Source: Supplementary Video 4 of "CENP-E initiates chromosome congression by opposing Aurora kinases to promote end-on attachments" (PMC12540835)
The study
The authors vary the activity or amount of CENP-E (kinesin-7) in dividing human cells and follow how chromosomes move to the spindle equator and how their kinetochores attach to microtubules.

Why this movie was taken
CENP-E was blocked with the reversible inhibitor GSK923295, which leaves some chromosomes near the spindle poles while most are at the metaphase plate. The drug was then washed out (label "CENP-E reactivated"). One live, non-transformed human RPE-1 cell, single panel, confocal, shown as a maximum projection. Gray: CENP-A-mCerulean, marking kinetochores. Red: Mad2-mRuby, a spindle checkpoint protein that accumulates on kinetochores lacking stable end-on microtubule attachments. The clock runs from 00:00 to 21:45, read as min:s, about 45 s per frame (inferred; the methods give 1 min for live confocal imaging). The exact delay between washout and 00:00 is not stated. The scale bar length is not given.

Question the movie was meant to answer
After CENP-E activity is restored, what happens over time to kinetochore positions and to the Mad2 signal on them?

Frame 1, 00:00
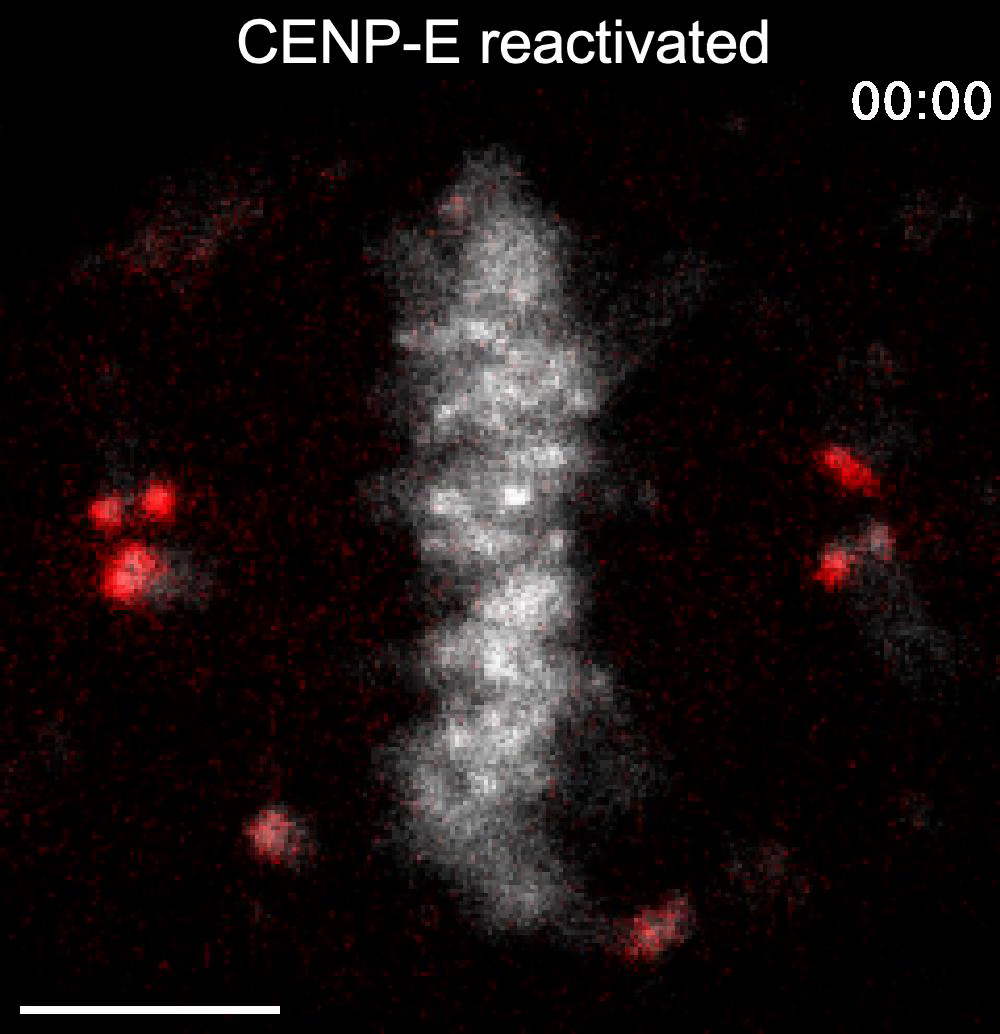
This human cell is held in mitosis by a handful of chromosomes that have not joined the rest. Each chromosome carries two sister kinetochores, marked here by CENP-A, which must bind microtubule ends from opposite poles. Kinetochores without stable end-on attachments recruit Mad2, which feeds the checkpoint signal that delays anaphase. In other work, CENP-E, a plus-end-directed motor on the kinetochore's outer layer, helps polar chromosomes move along microtubules toward the equator and supports the switch from lateral to end-on attachment. Washing out the inhibitor tests how position and attachment change once the motor works again.

At this moment the cell has two kinetochore populations. Most form a dense plate with almost no Mad2, so they have probably already gained end-on attachments without CENP-E activity. The outliers are Mad2-positive and lie where the unlabelled poles should be. Three bright foci cluster on one side. On the other, an elongated focus sits beside a chromosome whose two sisters are already unequal: the plate-facing one carries strong Mad2, the poleward one clear CENP-A but little Mad2. Two more kinetochores sit off the spindle axis, one between a pole and the plate and one beside the plate's end, with CENP-A more evident relative to Mad2. Blurred Mad2 patches further out are probably other unaligned chromosomes out of focus. With Mad2 still present, the checkpoint is probably active.

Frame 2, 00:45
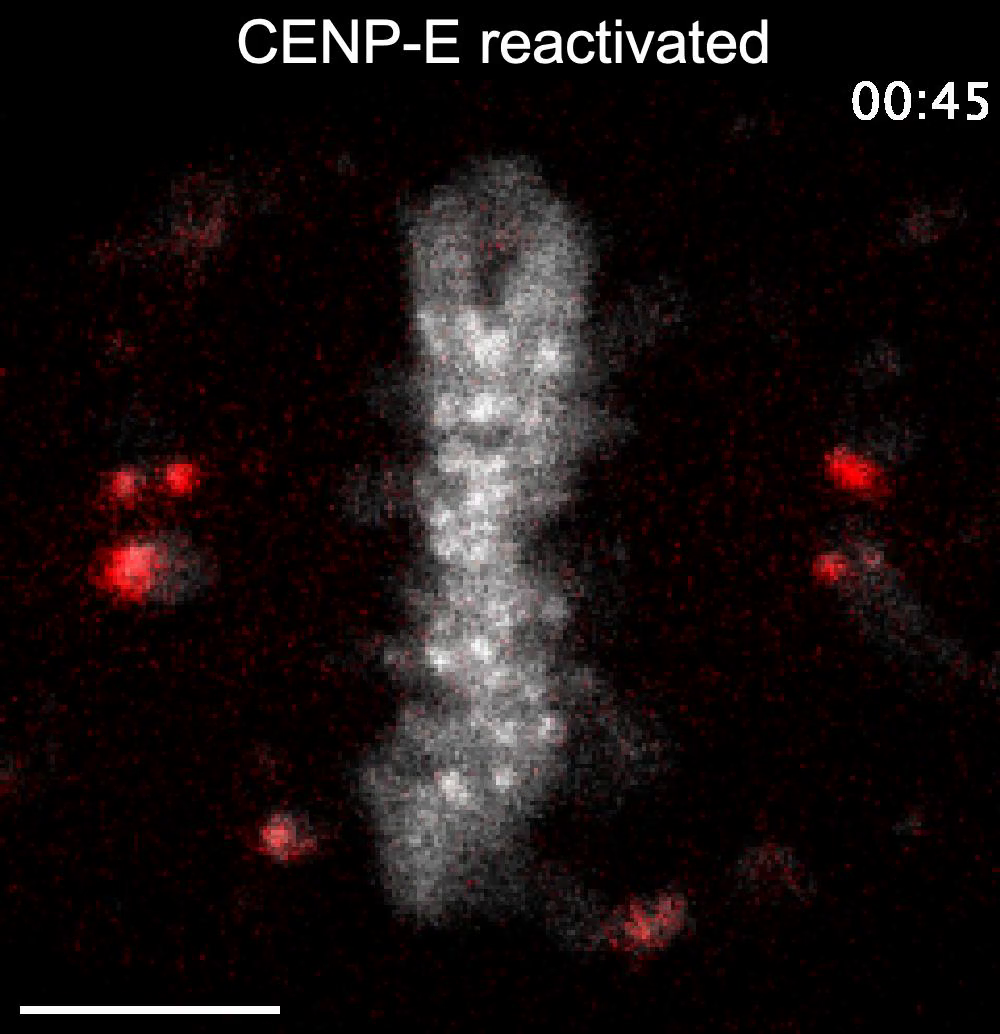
The polar chromosomes have barely begun to respond. The two neighbouring Mad2-positive kinetochores at one pole shift slightly, partly toward the plate, and keep their spacing, so they are probably sisters on one chromosome. The brighter focus beside them and both foci at the opposite pole stay almost in place, as do the two off-axis kinetochores. One small step cannot separate the start of CENP-E-driven transport from ordinary jitter or a slight turn of the spindle.

All these outliers keep their Mad2, so they still lack stable end-on attachments, and the checkpoint is probably still on. Aligned chromosomes are more mobile: the plate's middle looks tighter, and one end swings toward the pole carrying the pair, away from the off-axis kinetochore that lay beside it. This probably reflects attached kinetochores being pushed and pulled as their microtubules grow and shrink, with some spindle rocking. The plate gains no obvious Mad2, so its attachments seem to survive this movement.

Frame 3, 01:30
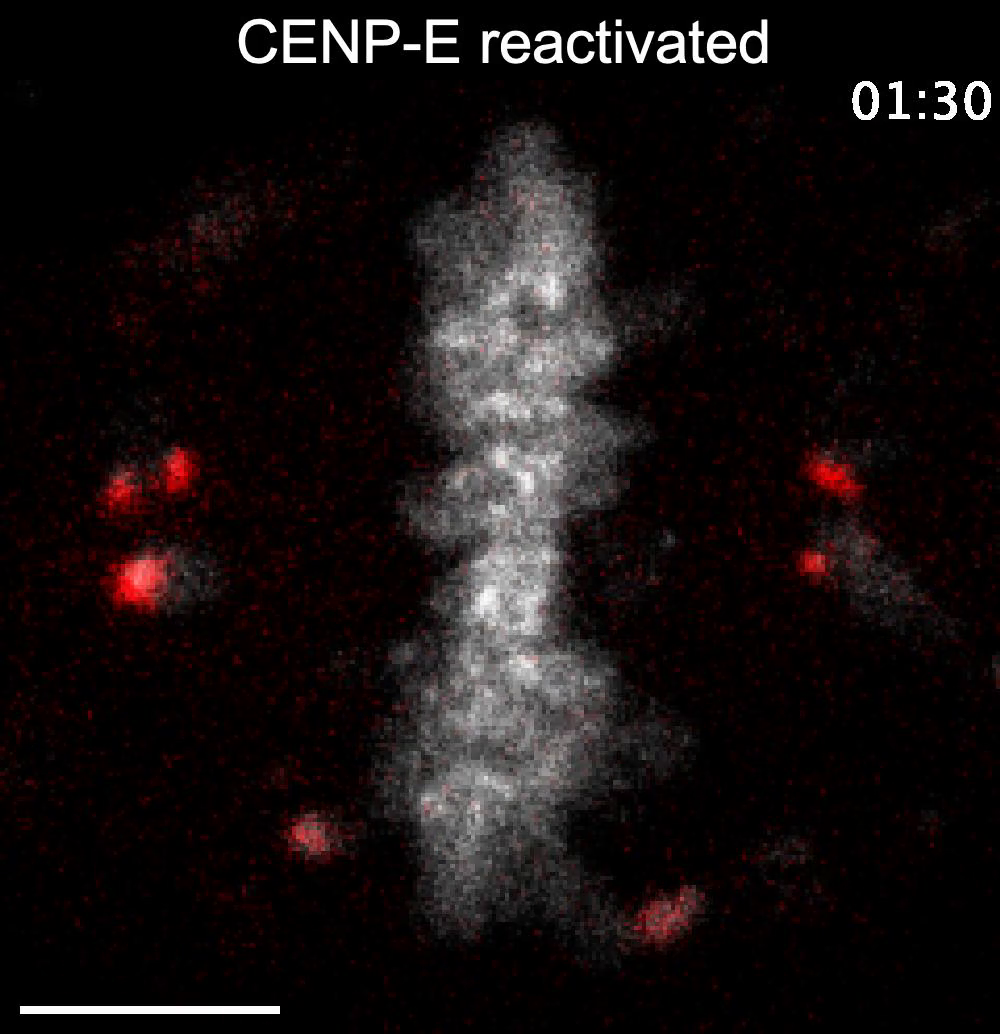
The first directed movement may be starting, but the plate itself is moving, which complicates the reading. The off-axis kinetochore between the pole carrying the pair and the plate moves equatorward, away from its nearly stationary polar neighbours. Because the plate shifts the same way by a similar amount, the gap hardly closes. CENP-E transport is possible, but so is drift with a shared microtubule array. Both bright Mad2 foci at the opposite pole step inward while the plate moves toward them, so their distance shrinks more. A slight shift of that whole spindle half could do the same.

The probable sister pair tilts rather than advancing, as lateral or one-sided microtubule contacts would allow. Mad2 persists on every outlier, so any movement has begun before stable end-on attachment.

The plate end that had swung toward the pair's pole now swings back, which fits oscillation or spindle rocking. The plate looks more ragged but remains nearly Mad2-free, so its attachments still hold.

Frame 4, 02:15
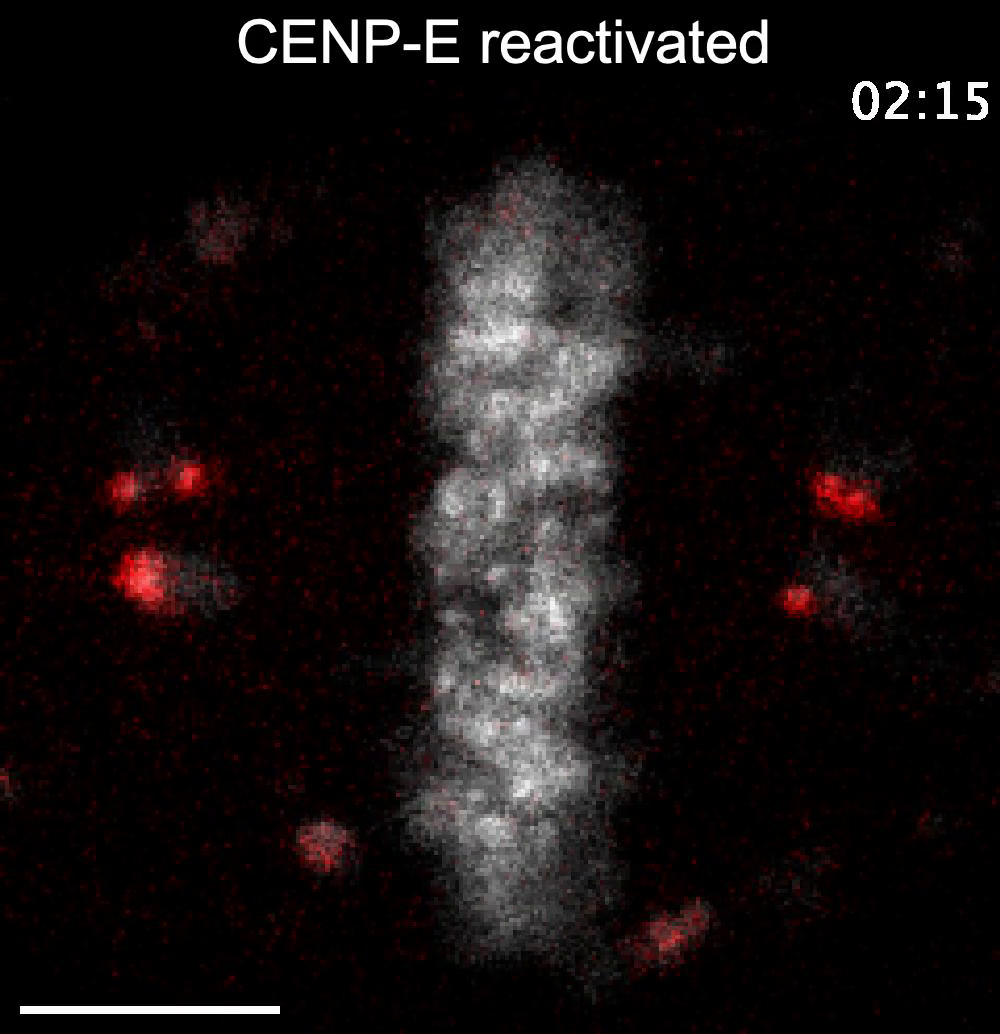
The two chromosomes at the pole opposite the pair now slide relative to each other, more around the pole than toward the plate. The plate-facing kinetochore of the lower one shifts mainly sideways, with only a small inward part, and its diffuse CENP-A trail swings with it. Its neighbour shifts less and slightly poleward, so the whole spindle half is not simply moving inward. Microtubules pivoting at the pole would explain this as well as CENP-E would. The neighbour now resolves into two touching Mad2 foci, so what I earlier counted as one kinetochore may be a sister pair.

The other outliers give little sign of directed transport. The probable sister pair turns nearer to the spindle axis without clearly advancing, and the bright focus beside it stays put. Both off-axis kinetochores largely follow the plate's drift. Mad2 persists on all of them, so stable end-on attachment still lags.

Aligned kinetochores draw into a more even plate as the ragged bulges retract, probably through oscillation of attached chromosomes. The plate remains nearly free of Mad2.

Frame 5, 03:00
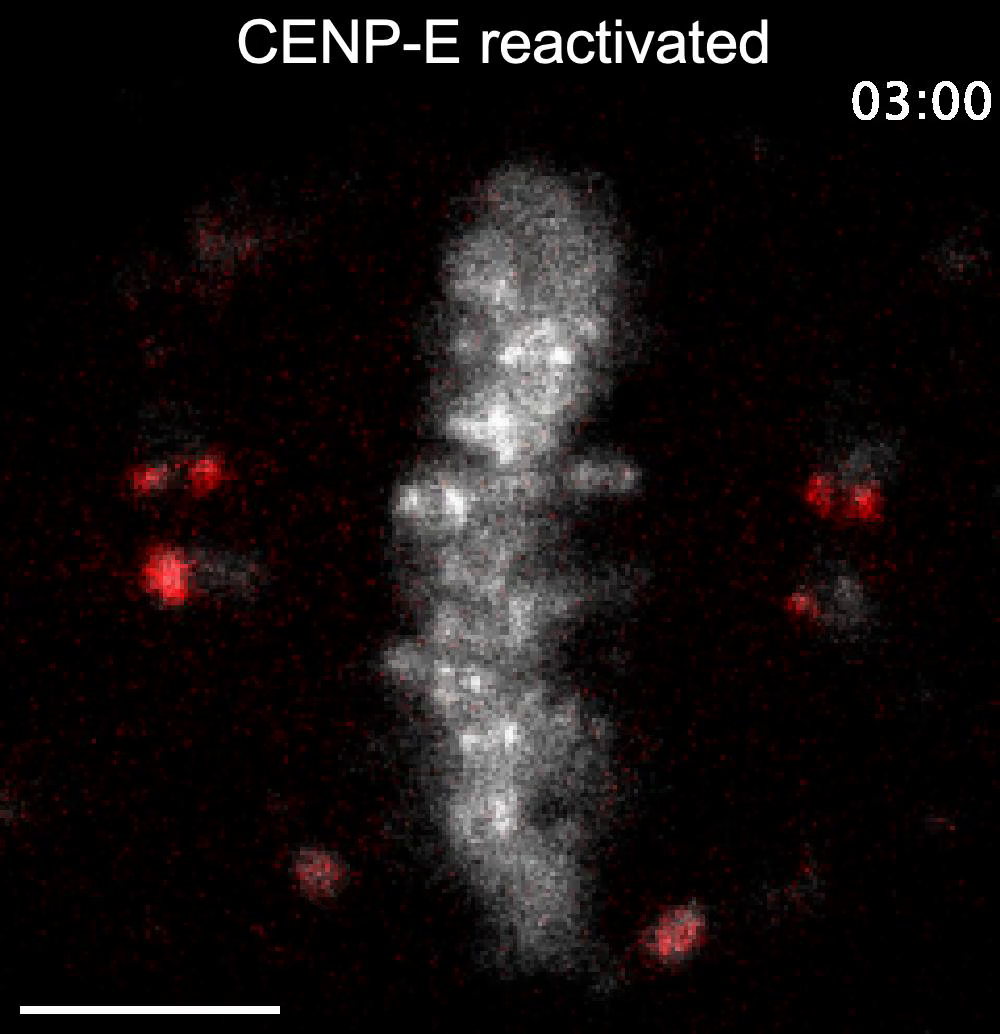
All three Mad2-positive kinetochores at the pair's pole now move equatorward together by nearly equal steps, the clearest inward movement on that side so far. CENP-E could be carrying the chromosomes along a shared microtubule bundle, but such matched steps also fit the whole pole shifting inward. The off-axis kinetochore on that side does not join them and moves slightly away from the spindle axis, so the entire half-spindle is not simply translating.

At the opposite pole, the kinetochore that slid sideways now stays where it is. Its Mad2 falls by roughly a third while its CENP-A stays constant, so focus drift is unlikely; this chromosome may be losing Mad2 without congressing. Its neighbour resolves into two separated foci, supporting a sister pair. Mad2 persists on all outliers.

In the plate, CENP-A pairs aligned along the spindle axis bulge toward opposite poles. Nearly free of Mad2, they are probably bioriented sisters oscillating independently.

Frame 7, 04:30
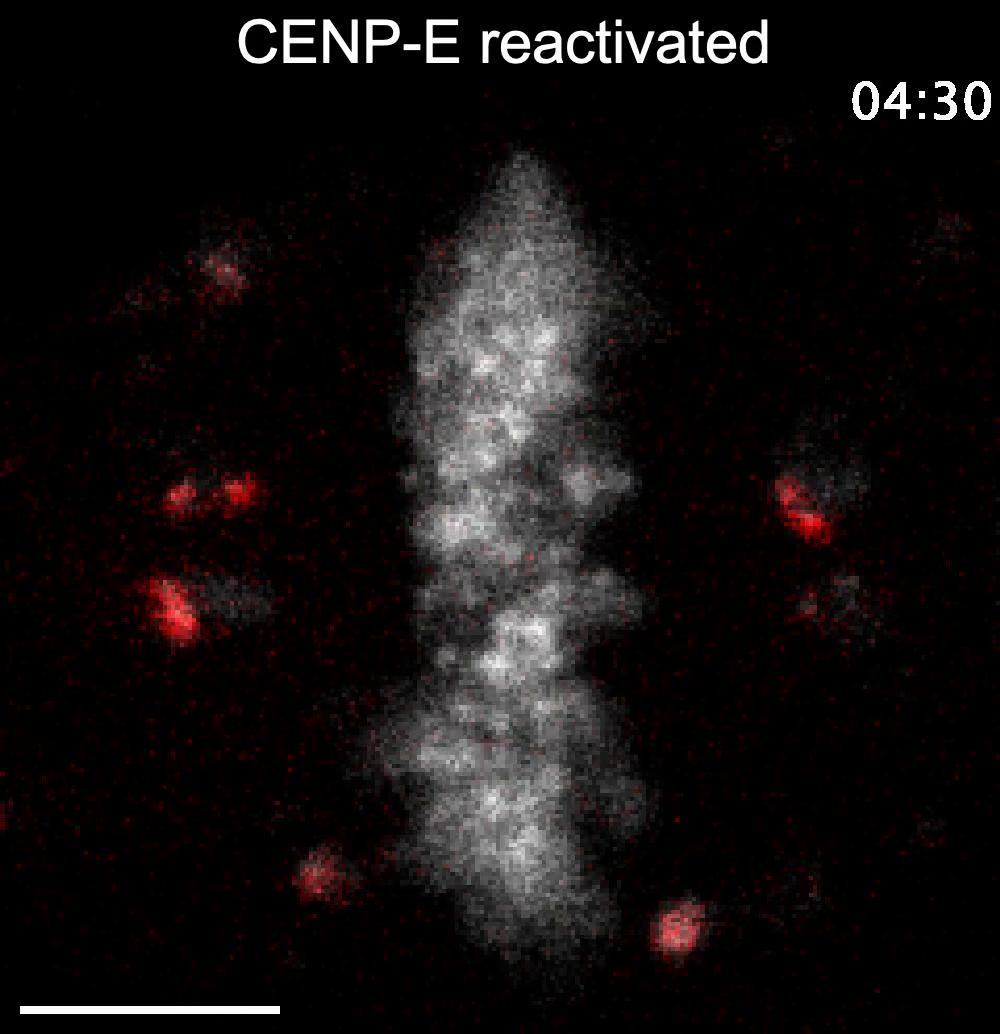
Two polar chromosomes are now moving steadily toward the equator, one from each pole, and this looks like real congression. The probable sister pair and the opposite pair both step inward over two consecutive intervals, faster in the second, while the plate's centre hardly moves, so their distance to it shrinks. The bright focus beside the first pair shares a sideways shift, probably spindle rocking, but barely advances. That weakens my earlier idea of a whole pole shifting inward. CENP-E walking individual kinetochores toward microtubule plus ends is the likely explanation.

Both moving pairs keep strong Mad2, so transport begins before stable end-on attachment, presumably on lateral contacts. The lagging bright focus elongates, as two close sisters would, without leaving the pole.

The stalled kinetochore near the opposite pole loses Mad2 signal further, while faint CENP-A remains beside it. It may be gaining attachment in place, though focus drift remains possible. Off-axis kinetochores stay put and Mad2-positive, so the checkpoint is probably still active.

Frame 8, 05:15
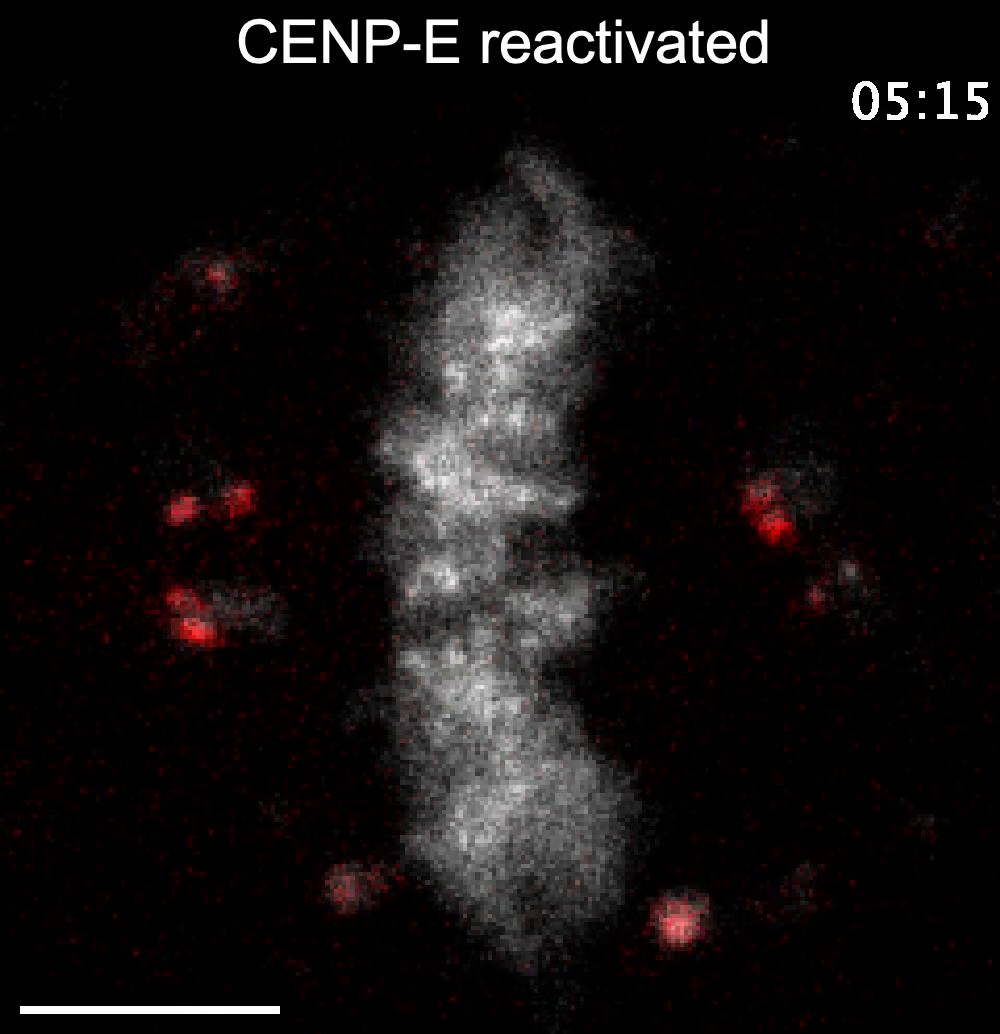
Congression now looks uneven: each chromosome moves on its own schedule, as expected if kinetochores engage separate microtubules. The sister pair at the pole opposite the first pair takes another clear inward step. The plate's middle bows away from it, so the gap narrows less than its movement suggests. The first pair stalls, turning slightly without advancing, so my "steady" congression holds for only one of the two. CENP-E transport may pause when lateral contacts detach or change.

The bright focus beside the first pair resolves into two and edges inward, supporting close sisters that may be starting to leave the pole. The off-axis kinetochore on that side makes its largest step toward the plate's end, its Mad2 perhaps weaker relative to CENP-A; the other off-axis kinetochore stays put.

Near the opposite pole, both sisters of the stalled chromosome are now sharp in CENP-A, yet only weak Mad2 remains on the plate-facing one and almost none on the other. Poor focus therefore does not explain its earlier Mad2 loss; it may be attaching end-on beside the pole, perhaps with both sisters facing it. Mad2 still marks the other outliers, while the bowing plate remains nearly Mad2-free.

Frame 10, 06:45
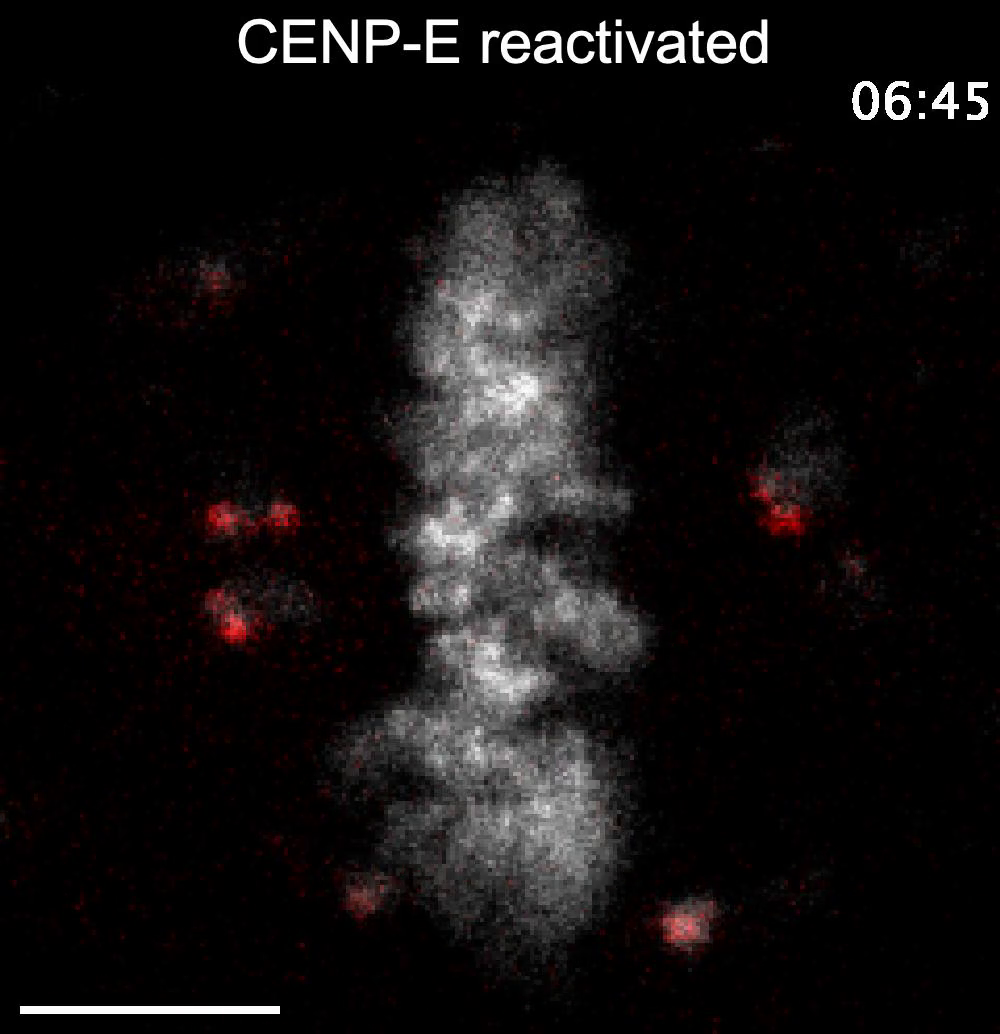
The two chromosomes at the first pole now advance together: their Mad2-positive pairs, nearly still at first, step equatorward by similar amounts in the later part of the interval. Both off-axis kinetochores and the plate drift the same way, so some of this is spindle movement, but the polar pairs go further and their gap to the plate narrows. CENP-E carrying both chromosomes along a shared bundle fits, though matched steps could also reflect inward movement of that pole.

At the opposite pole, the sister pair edges inward, then slips back by slightly more than the common drift, so congression has stalled there. Its lateral contacts may be losing to poleward force, from dynein for example.

The advancing pairs keep strong Mad2, so transport still precedes stable end-on attachment. The stalled chromosome now dims in CENP-A as well as Mad2, so it is probably leaving focus and its attachment can no longer be followed. A cleft briefly splits the plate and closes without visible Mad2 gain, so aligned chromosomes probably oscillate while staying attached.

